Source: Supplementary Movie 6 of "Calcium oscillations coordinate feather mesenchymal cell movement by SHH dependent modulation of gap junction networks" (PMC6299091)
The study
The authors use cultured embryonic chicken dorsal skin to ask which ion channels and cell-cell junctions shape calcium signals in feather buds, and how these relate to mesenchymal cell movement and bud elongation.

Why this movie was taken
It belongs to a set of perfusion tests for voltage-gated calcium channels. A Hamburger & Hamilton stage 35 feather bud in a skin explant, infected with RCAS-GCaMP6s-T2A-mCherry, is imaged by confocal microscopy. High-KCl solution (100 mM) is used to depolarise cells. Nifedipine (50 µM), a blocker of these channels, is present from 0 to 360 s; KCl from 180 to 360 s. Bath exchange is slow, taking up to 2 min. Left panel: GCaMP6s (green, brighter when calcium rises) and mCherry (red, expression reference). Right panel: pseudocolour GCaMP6s/mCherry ratio; the colour scale is not visible in the frames seen. Printed clock 00:00 to 08:56, read as min:s; a treatment label appears under it. Scale bar 50 µm.

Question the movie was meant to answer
With nifedipine present, does calcium in the bud change when KCl is applied or after washout, and if so where and when?

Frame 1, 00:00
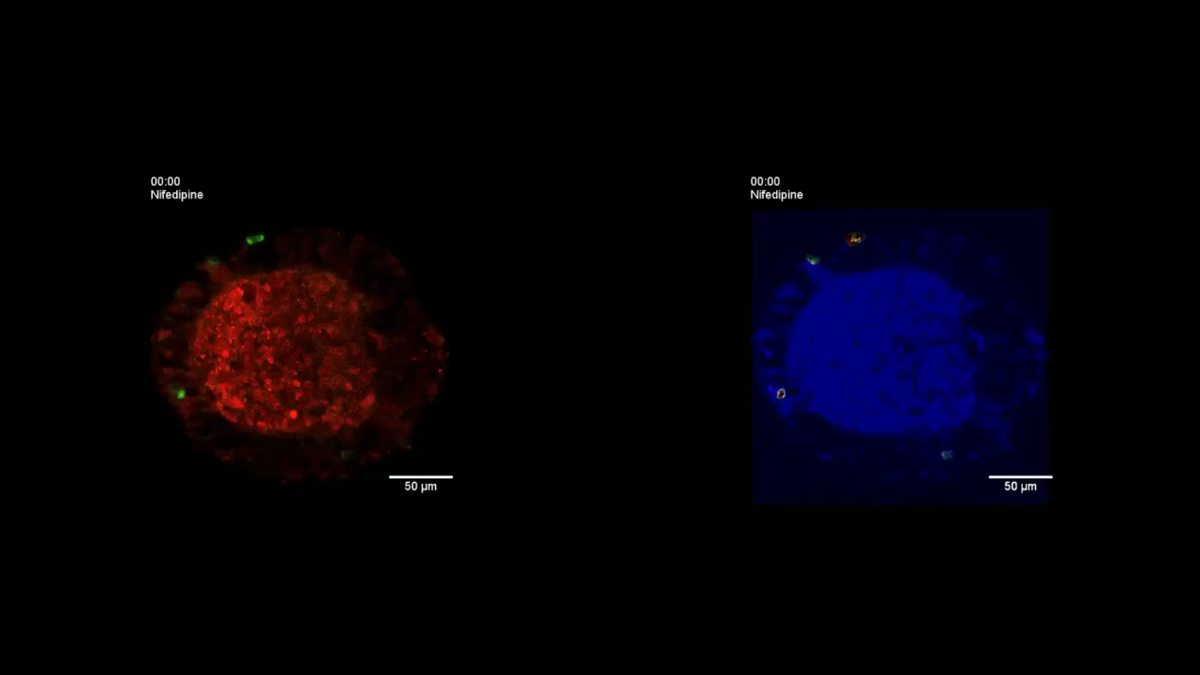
The feather bud is a core of dermal mesenchyme wrapped in epithelium, seen here in optical section as a densely packed mass of mCherry-expressing cells inside a dimmer, patchily labelled rim that is probably the epithelium. The virus carries GCaMP6s and mCherry as one transcript, split by T2A, so mCherry reports how much sensor each cell makes and the ratio reports its calcium. Cells hold cytosolic calcium low by pumping it out or into the ER. Where voltage-gated channels are present, depolarisation opens them and calcium flows in; gap junctions can couple neighbouring cells. High KCl will collapse the potassium gradient and depolarise the cells, while nifedipine should block L-type channels, so any rise that persists would need another route or incomplete block.

At the start the mesenchyme is quiet: GCaMP6s is barely detectable and the ratio is low and nearly even throughout the core. mCherry is stronger along one flank but the ratio is not, so that difference reflects expression or infection, not calcium. Only a few isolated cells at the periphery have high ratios; they may be spontaneously active, or damaged and leaking calcium in. With slow bath exchange, nifedipine may not yet be at full strength, so this quiet cannot be credited to the drug.

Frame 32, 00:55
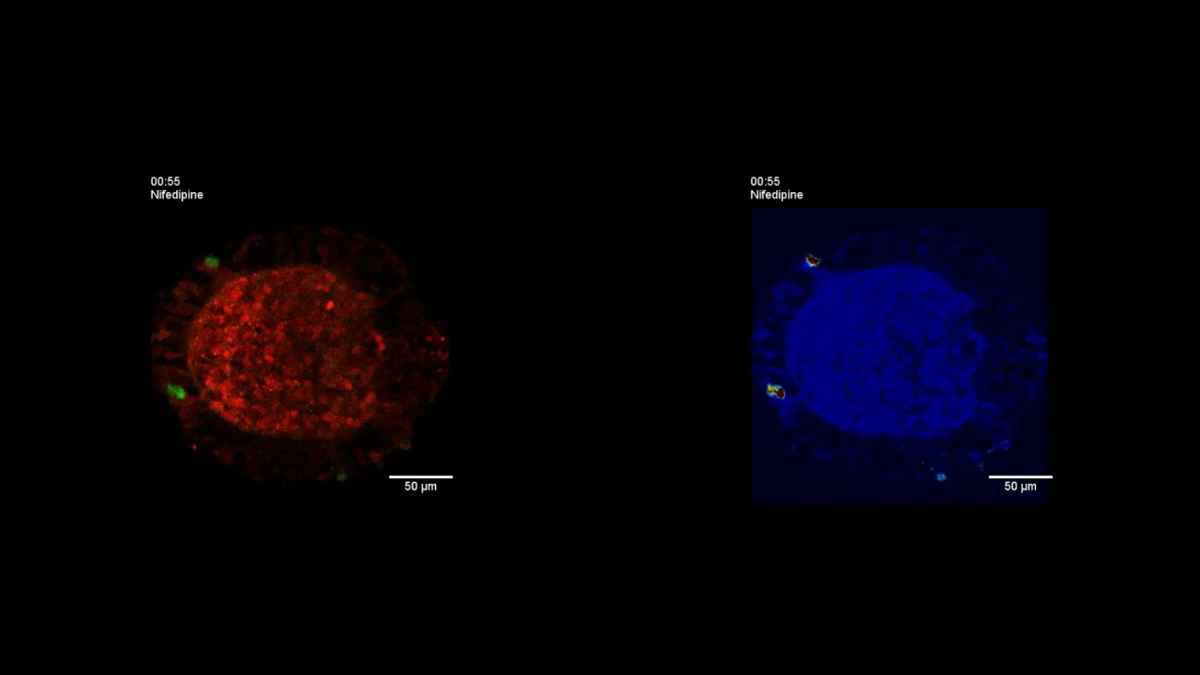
The mesenchyme stays at resting calcium through almost the first minute of nifedipine: its ratio remains low and even, with no cell flashing and no wave crossing the core. Adding the drug therefore sets off no calcium rise by itself. It causes no visible fall either, but calcium was already so low that a block of resting L-type entry could be missed. Whether the block works can only be tested once KCl depolarises the cells.

High calcium remains confined to scattered peripheral cells, and which ones show it changes. One in the outer rim is lost within about 16 s, while two nearer the core come to show stronger GCaMP6s and higher ratios. These could be independent changes in calcium, but the mCherry pattern also changes, with different bright core cells coming into view, so the tissue has probably shifted through the focal plane. Either way, the neighbouring mesenchyme does not respond, so no signal visibly spreads from these cells.

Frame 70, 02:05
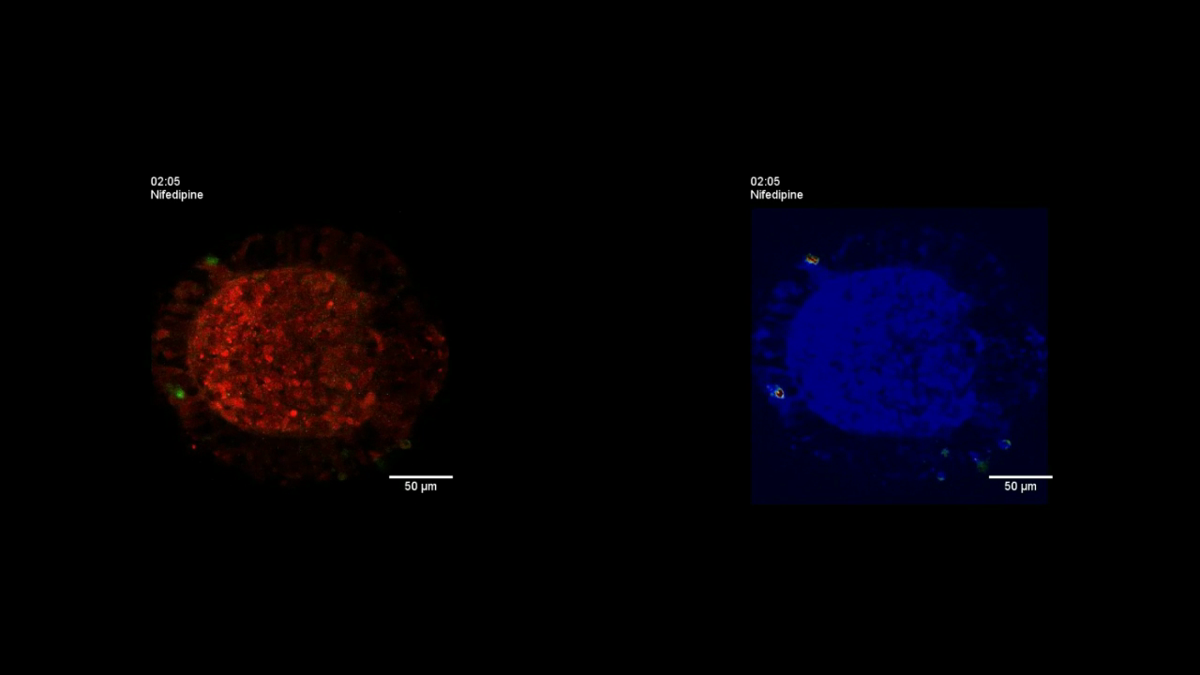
The mesenchyme still holds calcium at rest after two minutes in nifedipine, its ratio low and even with no wave. Bath exchange should now be nearly complete, so this is a useful baseline for KCl, though it still does not show that the block works.

One slender cell at the core's margin, near the boundary with the epithelium, shows a small calcium rise: its GCaMP6s appears by 01:06, is clearest with a ratio spot at 01:17, then fades over tens of seconds. Nearby mCherry landmarks hold fairly steady during the rise, favouring a real transient, perhaps ER release or entry through channels nifedipine spares. Its neighbours stay quiet, so it does not visibly spread.

The two high-calcium cells beside the core remain elevated for over a minute, which fits damage or failed calcium clearance better than brief spontaneous pulses. Their signal areas are smaller by 02:05, and a few weak spots emerge in the rim, but mCherry detail shifts too, so focus may contribute.

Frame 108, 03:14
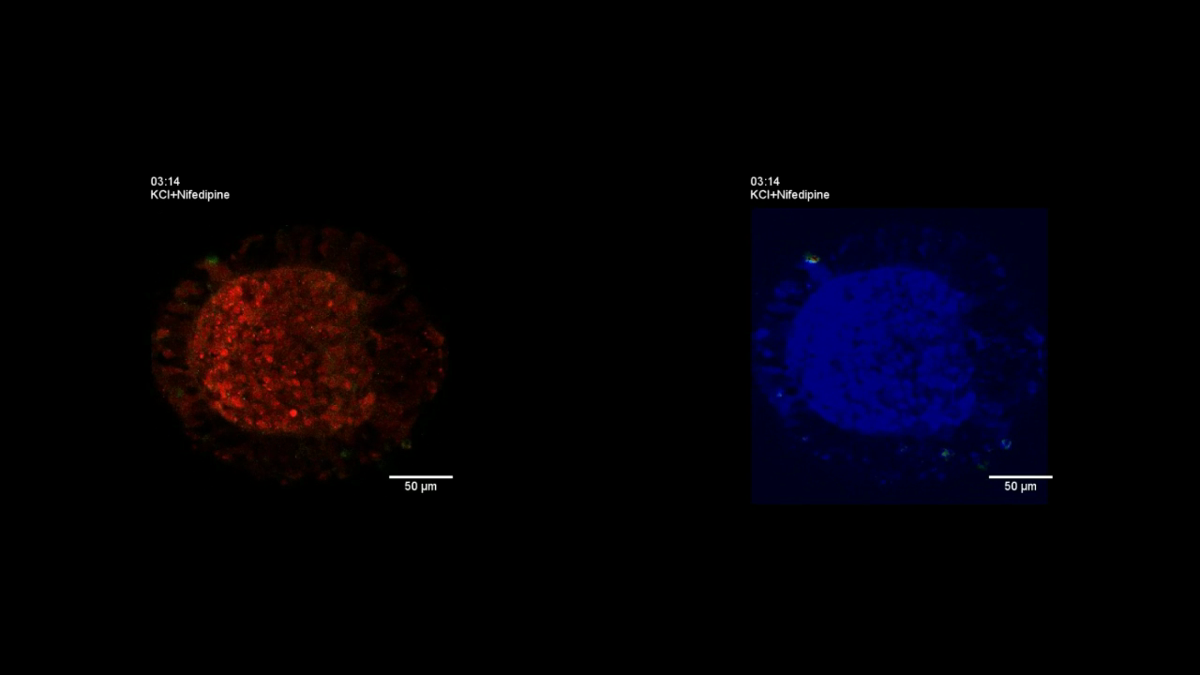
The mesenchyme still rests at low calcium as KCl begins to enter: its ratio stays low and even through 03:14, with no flash or wave. This is not yet evidence that nifedipine blocks the response. KCl has been flowing for only about 14 s, and in a bud of the same stage from the same study given KCl alone, the core takes about 45 to 60 s to begin its rise.

One cell in the peripheral layer raises its calcium briefly, with GCaMP6s and the ratio up from about 03:00 to 03:06 and gone by 03:14. The first KCl could have reached this exposed cell, but the slender cell at the core margin also brightens again at about 02:20 to 02:38, before KCl, so spontaneous activity is just as likely. Neither cell's neighbours follow.

Of the two persistently high cells, one declines steadily from about 02:05, is near half by 02:25 and weak by 03:14, while the other stays elevated but fluctuates. Core mCherry landmarks swing back and forth while the first cell only falls, so focus alone is a less likely cause; it may have regained calcium clearance, or leaked its sensor if damaged.

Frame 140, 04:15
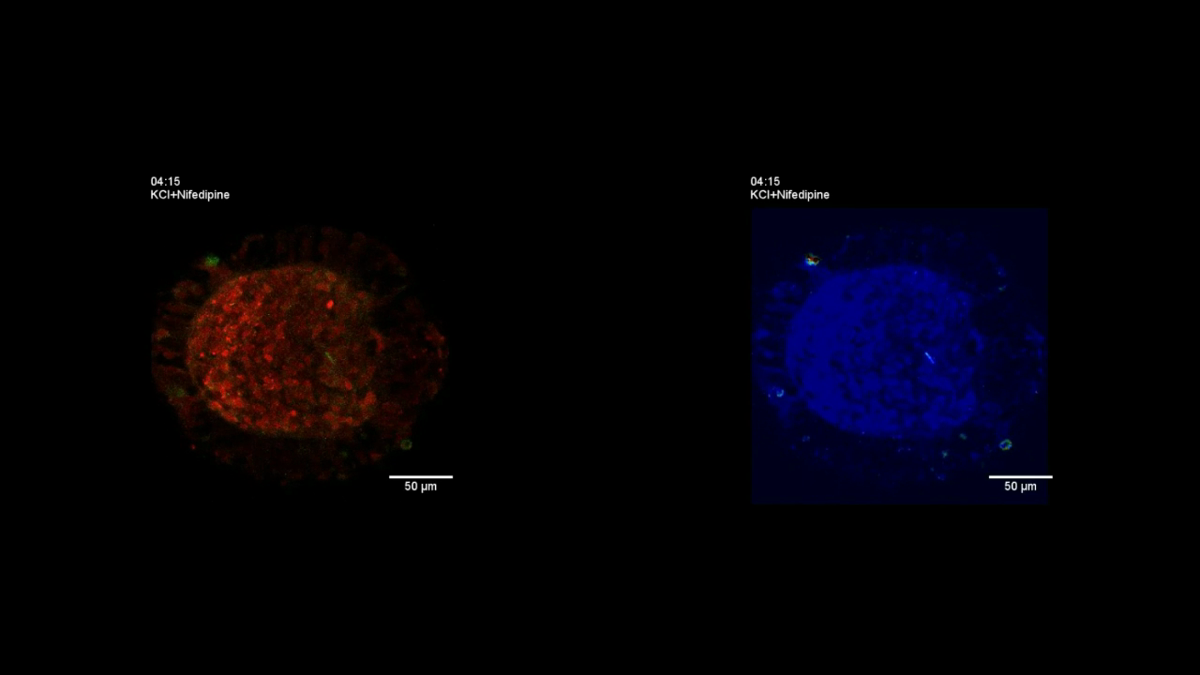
The mesenchyme as a whole still makes no obvious calcium response after about 75 s of KCl: its ratio stays low, with no wave or shared flash. Core GCaMP6s has crept up by only about 15% since KCl began. At the same delay in a KCl-only bud of this stage, the core had just started to respond, with GCaMP6s up by about two thirds, so the difference fits nifedipine slowing or blocking depolarisation-driven entry but is still early.

One thin structure about 12 µm long, inside the core, is the exception. Its GCaMP6s first shows at about 03:20, wavers and shortens around 03:37 to 03:45, then strengthens, with its strongest ratio at 04:15. It is probably a slender cell or cell process, perhaps using nifedipine-insensitive entry or ER release. mCherry landmarks change as it wavers, so focus explains part of this, but its ratio is higher at 04:15 than at 03:53 with similar landmarks, favouring some real rise. Its neighbours stay quiet.

The high-calcium cell beside the core dims and recovers with these focal shifts. The one that faded earlier regains only a weak, short signal at about 04:06 to 04:16, so its decline was probably a real loss of calcium or sensor.

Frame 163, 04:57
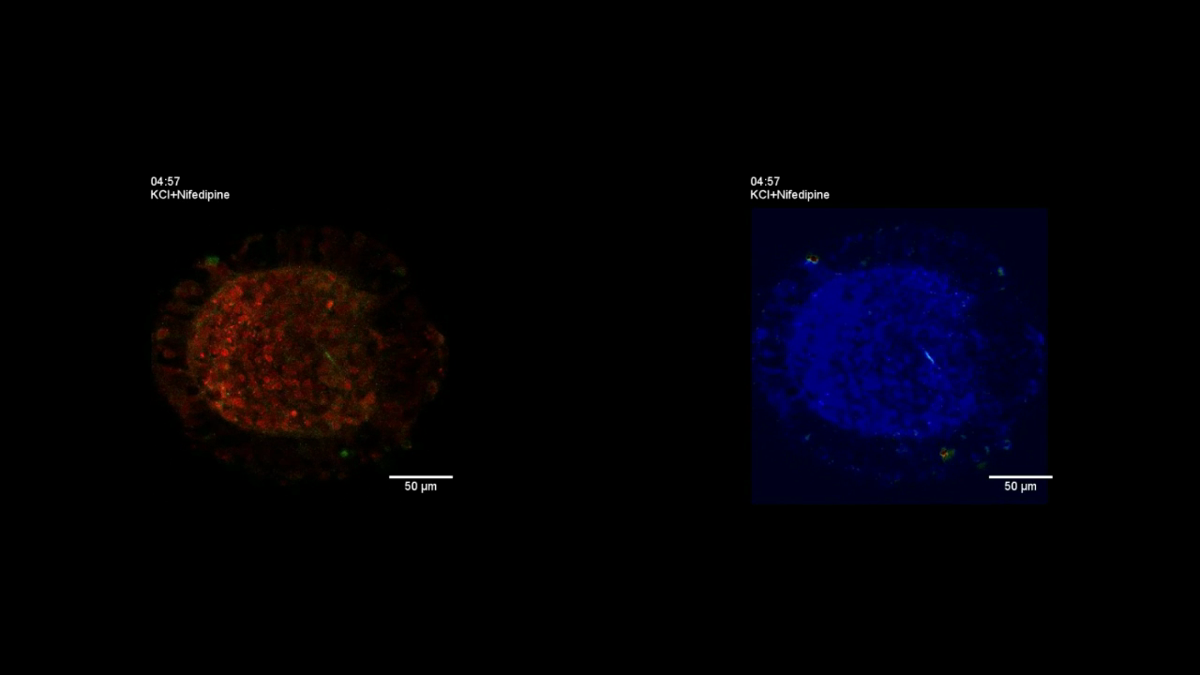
The mesenchyme still does not mount a collective calcium response after nearly two minutes of KCl. Its ratio stays low across the core, with no wave or shared flash, and core GCaMP6s is only about a quarter higher than when KCl began. In a KCl-only bud of the same stage, core GCaMP6s had risen about fourfold by this delay. Slow delivery or a general lack of channels therefore explains this silence less well, and block of L-type entry by nifedipine better, although the two buds are different and depolarisation is not measured. Faint high-ratio specks are more common near the core margin, but mCherry is dimmer there too, so they may be noise.

The slender cell or process inside the core keeps gaining GCaMP6s at a length of about 10 to 12 µm. More of it passes into high ratio, so it brightens rather than grows, suggesting continuing calcium elevation. Its neighbours do not join.

Two sites about 20 µm apart fire almost together beside the strongly mCherry-positive flank: a rim cell at the boundary from 04:43 to 04:50 and a core-margin cell from 04:43 to about 05:00. No signal is seen crossing between them, so a shared trigger or chance is as likely as spread.

Another rim cell, weakly and intermittently visible before, brightens sharply by 04:53; a local calcium rise or a focal shift could explain it.

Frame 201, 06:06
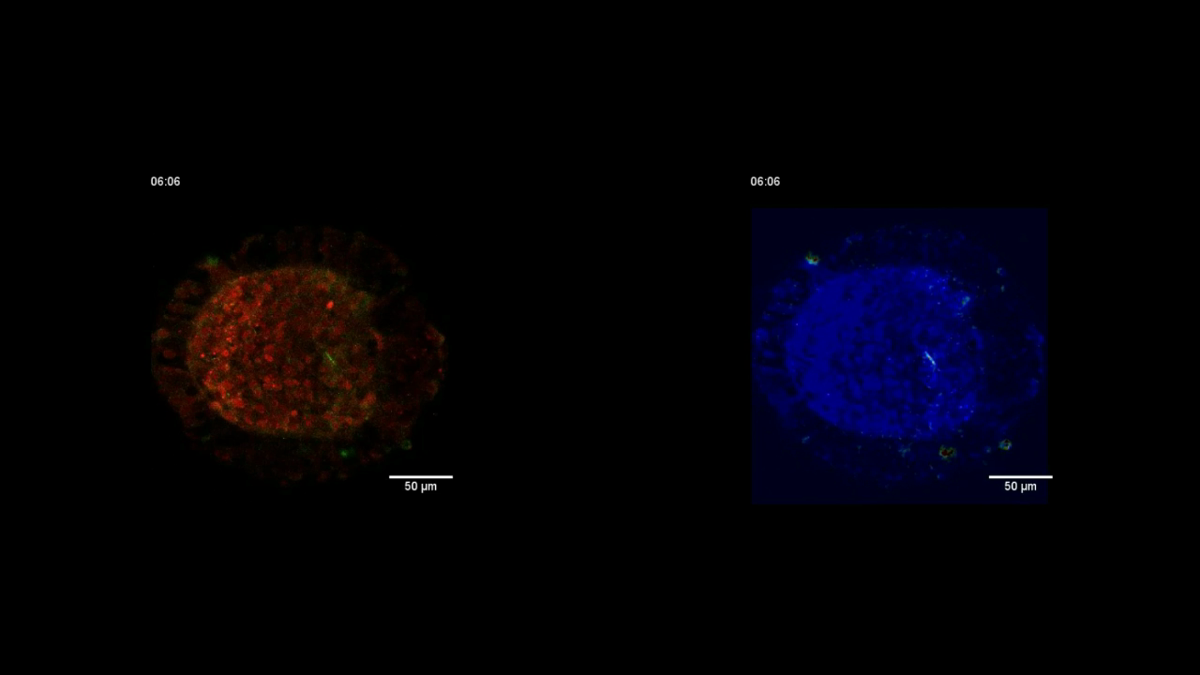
The mesenchyme makes no collective response through the rest of the KCl period: from 04:57 to 05:55, when exchange should be complete, its ratio stays low with no wave or shared flash. By the end of KCl its GCaMP6s is about a third higher than at the start, a slow, diffuse creep, while a KCl-only bud of the same stage reached about sixfold. A core that can respond so strongly makes block of L-type entry by nifedipine the best explanation. The creep could be residual entry, but mCherry falls by about a fifth over the same time, which inflates the ratio. By 06:06 both drugs are being withdrawn, but only for seconds, so the cells probably still sit in KCl and nifedipine.

The slender cell or process in the core holds high calcium throughout and reaches its brightest at about 05:20 to 06:06. From 05:55 faint signal also appears beside it, and at 06:06 a small patch lights at the core margin on the same side. These could be first local rises, but similar specks there came and went during KCl, so noise from dim mCherry is as likely.

In the outer rim, one cell flashes at 05:22 and is lost by 05:44, without visible spread to its neighbours.

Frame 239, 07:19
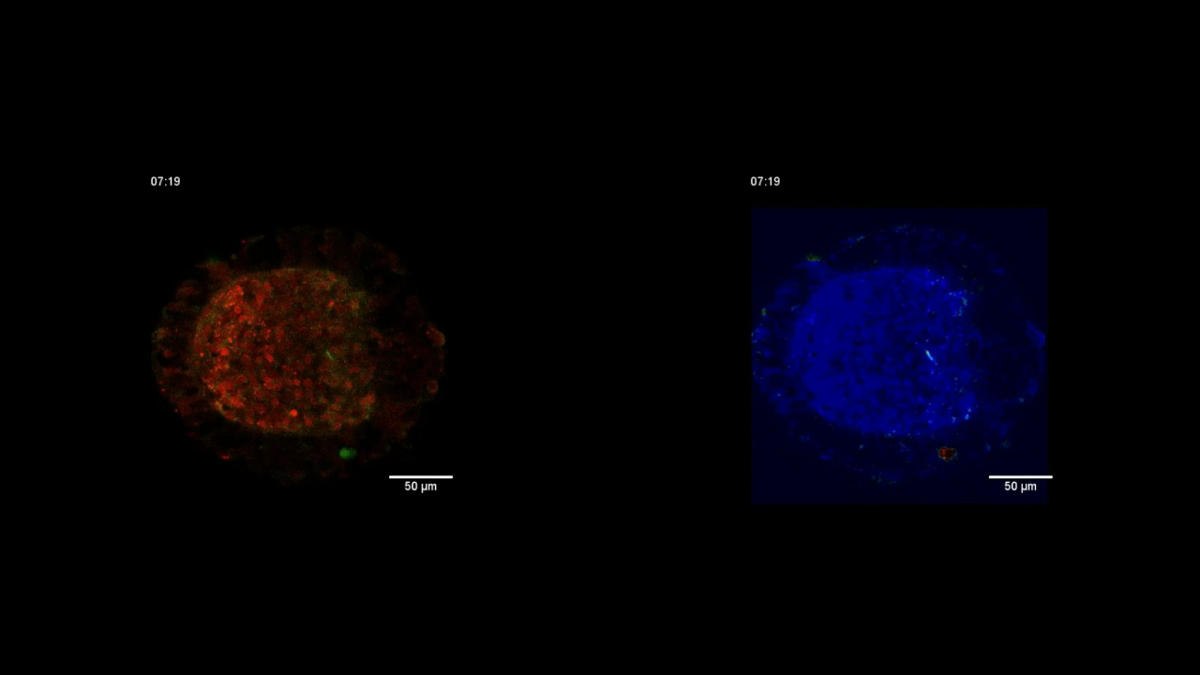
The mesenchyme makes no collective calcium response through the first 80 s or so of washout, with no wave or shared flash across the core. This is a revealing period: if nifedipine releases its channels while KCl still depolarises the cells, calcium could rush in late. No such rebound appears by 07:19, but exchange may take until about 08:00, so channels may still be blocked, or KCl may be leaving first. The slow creep in core GCaMP6s levels off at about 06:50, near 45% above its level when KCl began.

Two small sites raise their ratio almost together. One, inside the core toward the weaker-mCherry side, is up from about 06:49 to 07:00. The other, at the core's margin, starts at 06:53, persists at 07:08 and is gone by 07:19, with weaker spots just along the epithelial boundary. It lies where the slender cell rose at 01:17, so that cell has probably fired again. The sites are almost 60 µm apart and nothing fires between them; a focal shift begins at about the same time and may contribute. The patch noted at 06:06 only flickers.

The slender cell or process in the core stays high, though shorter and fluctuating. The rim cell that appeared by 04:57 brightens further, while the persistent cell beside the core loses more than half its GCaMP6s and another rim cell vanishes together with its mCherry, so focus explains at least the last of these.

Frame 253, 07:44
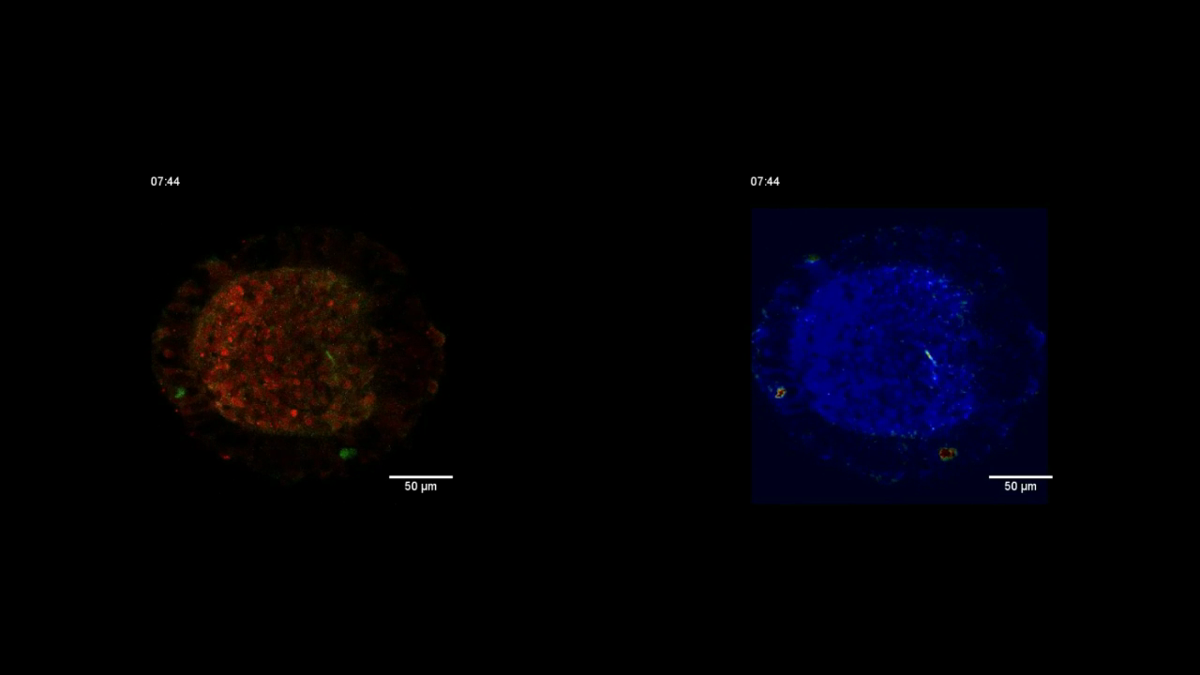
The mesenchyme still shows no collective rebound after about 104 s of washout: its ratio stays low across the core, with no wave or shared flash. A late calcium influx as nifedipine leaves is becoming less likely, though the drug may unbind more slowly than the bath clears. KCl is leaving too: in a KCl-only bud, core calcium had fallen by more than a third from its peak by this point in washout, so the drive for a rebound is fading. Scattered specks increase along the core margin on the weaker-mCherry side, but they flicker, do not merge, and multiply as mCherry dims while GCaMP6s does not rise, so they are probably ratio noise.

One cell in the rim, beside the strongly mCherry-positive flank, is the clear change. Its ratio is barely raised at 07:22, obvious by 07:27 and very high by 07:41 to 07:44. It lies at the site of the cell that was persistently high until it faded after 02:05, so the same cell, or one directly beside it, has probably become active again. Many core mCherry landmarks hold, favouring a real calcium rise over about 20 s. Its neighbours stay quiet.

The slender cell or process stays high and strengthens by 07:41, with a longer signal; slight focal drift could contribute.

